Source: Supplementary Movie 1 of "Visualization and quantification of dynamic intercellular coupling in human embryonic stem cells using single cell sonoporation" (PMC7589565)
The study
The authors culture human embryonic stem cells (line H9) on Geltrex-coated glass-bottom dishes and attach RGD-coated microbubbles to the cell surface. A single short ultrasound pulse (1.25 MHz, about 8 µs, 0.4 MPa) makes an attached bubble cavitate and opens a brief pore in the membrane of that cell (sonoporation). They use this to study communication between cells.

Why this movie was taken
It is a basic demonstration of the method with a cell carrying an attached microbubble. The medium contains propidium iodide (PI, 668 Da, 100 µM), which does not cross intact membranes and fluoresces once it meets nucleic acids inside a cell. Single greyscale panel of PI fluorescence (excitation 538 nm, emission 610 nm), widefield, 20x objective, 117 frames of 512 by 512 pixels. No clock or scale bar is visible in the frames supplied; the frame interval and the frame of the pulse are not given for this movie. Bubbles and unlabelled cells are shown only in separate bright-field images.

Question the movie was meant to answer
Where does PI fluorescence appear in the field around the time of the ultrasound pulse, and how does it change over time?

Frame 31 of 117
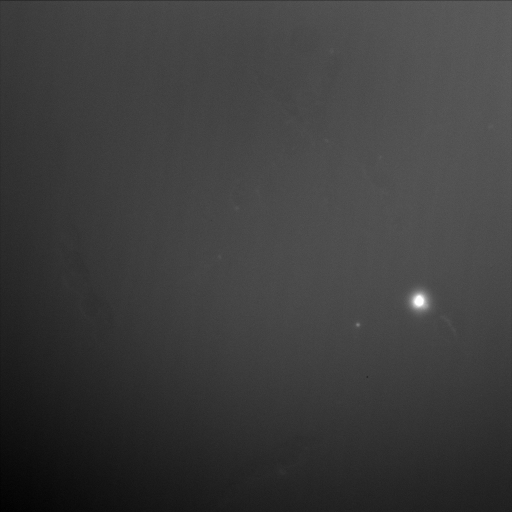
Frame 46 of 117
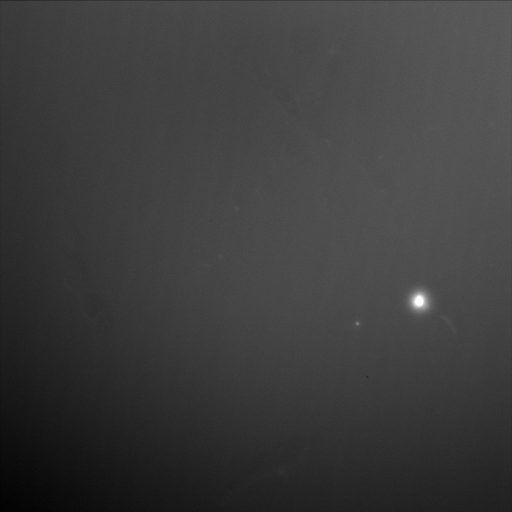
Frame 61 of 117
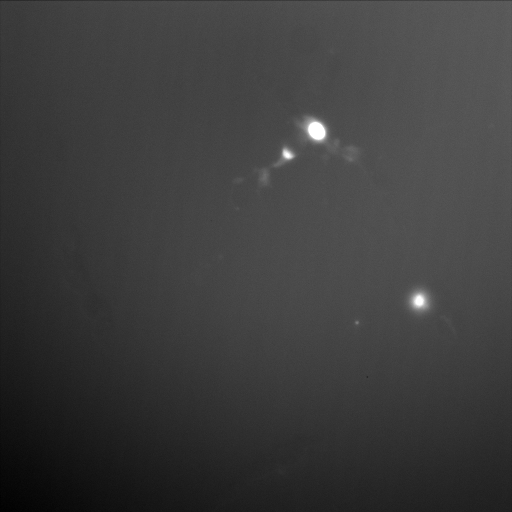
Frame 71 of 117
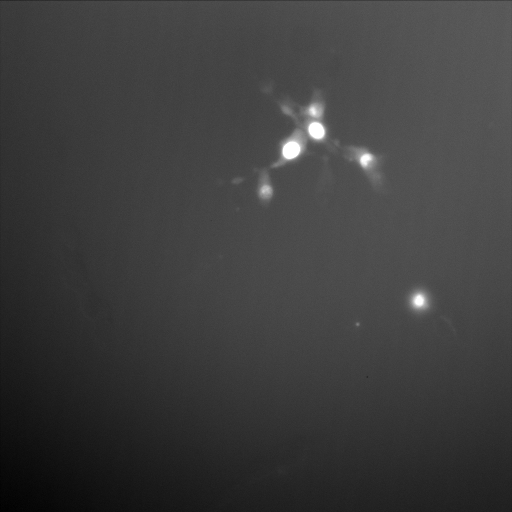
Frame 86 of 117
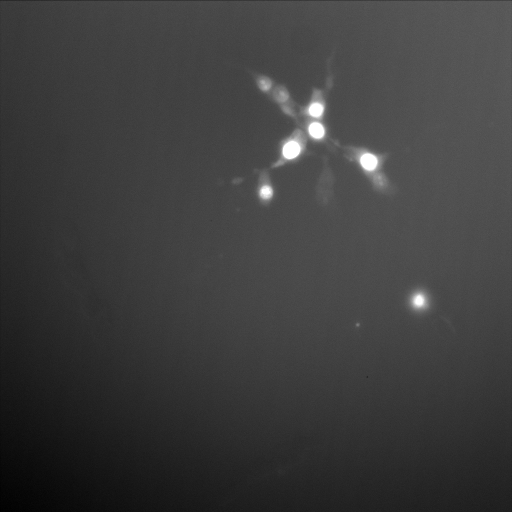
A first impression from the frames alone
PI entry begins at two separated sites in the same frame, suggesting that one pulse opened more than one cell. Seen: no gain at frame 57 in the sheets (notes: none through 59). At frame 60 the first nucleus is largely saturated, while a second bright patch sits in the tail and corner of the next cell. The gap between them is dim. Inference: a simple spread from one porated cell should fill the facing side of the neighbour first, but this neighbour stains on the side away from the first nucleus. Two pores, a single bubble touching an unresolved process, or a fast hidden process could each explain it. If two cells were porated, transfer measurements that assume one source would be biased.

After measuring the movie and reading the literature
One ultrasound pulse probably loaded two cells directly
In a movie meant to show dye entering one stem cell and passing to its neighbours, dye appears in the same first frame at two separate places, and the paper's own bright-field picture has an unmarked bubble-like dot at the second place, so one neighbour was probably punctured directly.

What could not be tested comes first: there is no fast imaging of the bubbles and no gap-junction blocker in this field, so the cause of the second onset is inferred. The claim covers one pulse in one field.

Movie S1 is offered as one bubble, one pore, then dye passing from cell to cell. Nothing rises above noise through frame 59. In frame 60 two separate areas light together: the first nucleus with a process, and the tail and lower-left corner of the neighbour. Between them the signal falls to 0-1 grey levels and then climbs to 73; averaged over a small gap region it is 1.1, slightly above zero and possibly halo. The neighbour fills from its far side: far and near halves read 18.5 and 0.8, then 80 and 12. A distant dead nucleus is steady.

The source figure supplies the test the first reader asked for. Fig 2A marks one dot but shows a second strong one on the neighbour's tail. Registered to the movie it falls in, or within about 2 px of, the second onset area. Both strong dots on the cluster match an onset site; none of seven other spots, mostly off cells, shows any rise.

Some measurements cut the other way. A weaker spot remains at the second site after the pulse, and two control dots vanished without loading any cell, so neither loss nor survival of a dot proves cavitation. Landmarks were read by eye.

Other movies fit. S4, with one bubble, starts at one site; S5 and S2, with several, start at many. S3, presented as single-cell loading, also starts at two, but its second site lies at the crop edge and no bubble can be assigned. Thus one of two other single-cell movies repeats the pattern.

Spread from the first cell is unlikely: at the paper's diffusion coefficient and about 5.2 s per frame (inferred from Fig 4), dye would move about 4 um, not about 30 um. A second bubble porating the neighbour, or its contact with the next cell, is the best explanation.

The paper calls Fig 2 single-cell loading and reports deliberate multi-bubble loading elsewhere. The physics is known; new is that this demonstration appears to have an unmarked second source. Transfer itself stands: other cells fill later and gradually. No permeability value comes from this field.

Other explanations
1. Fast hidden passage from N1 to N2's tail through a process or nanotube (about 6%). For: overlapping processes; a process poor in nucleic acid would be dim; gap ROI is 1.1, not exactly zero. Against: 73-80 levels at the far corner with 0-1 between; too far at the paper's D; no reason to end at the dot.
2. The arrowed bubble or the tiny third dot opened both cells (about 4%). Against: the second site is about 45 px (about 35 um) away, and effects fall with bubble-cell distance (PMC5832802). The third dot lies about 10 px from the arrowed one, so its own effect cannot be separated.
3. Only LL was porated at the junction and passed dye back to N2 (about 4%). Against: N2 corner and tail (73-12) exceed LL (about 15) at frame 60. Still a second source.
4. Imaging artefact (under 1%): dead nucleus steady at 77-79; 7 of 7 control spots flat.

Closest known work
Nearest opened: PMC7589565 (source), where one pulse with several bubbles loads several cells (Figs 3, 6). Left as new: in the field labelled single-cell (Fig 2/Movie S1) there are two onset sites and an unmarked second dot. PMC5832802 (opened, passages): single pulse, PI uptake depends on bubble-cell distance; no coupled neighbours or second source in the passages read. PMC10521752 (opened, passages): review, single-bubble collapse gives site-specific pores; nothing on mis-assigned sources in the passages read. Abstracts only, not opened: PMC12663178 (one cavitation event permeabilises many E. coli by distance), PMC6724477 (bubble array sonoporating in parallel), PMC6971000 (scrape-loading gap-junction assay).

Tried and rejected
S3 as a crop of S1 (same frame count and onset): best four-frame match 0.68, inconclusive; S3's left patch fades (66 to 42) while S1's sites grow, so treated as another field, not proven. 'The dot vanished' as proof of cavitation: rejected, because a remnant persists at the second site and two control dots vanish without loading. Saturated nuclei not used for kinetics beyond onset order. Display jump and background change: not found. Searches (openly licensed part of PubMed Central only): no report found of an unrecognised second bubble in gap-junction dye transfer.

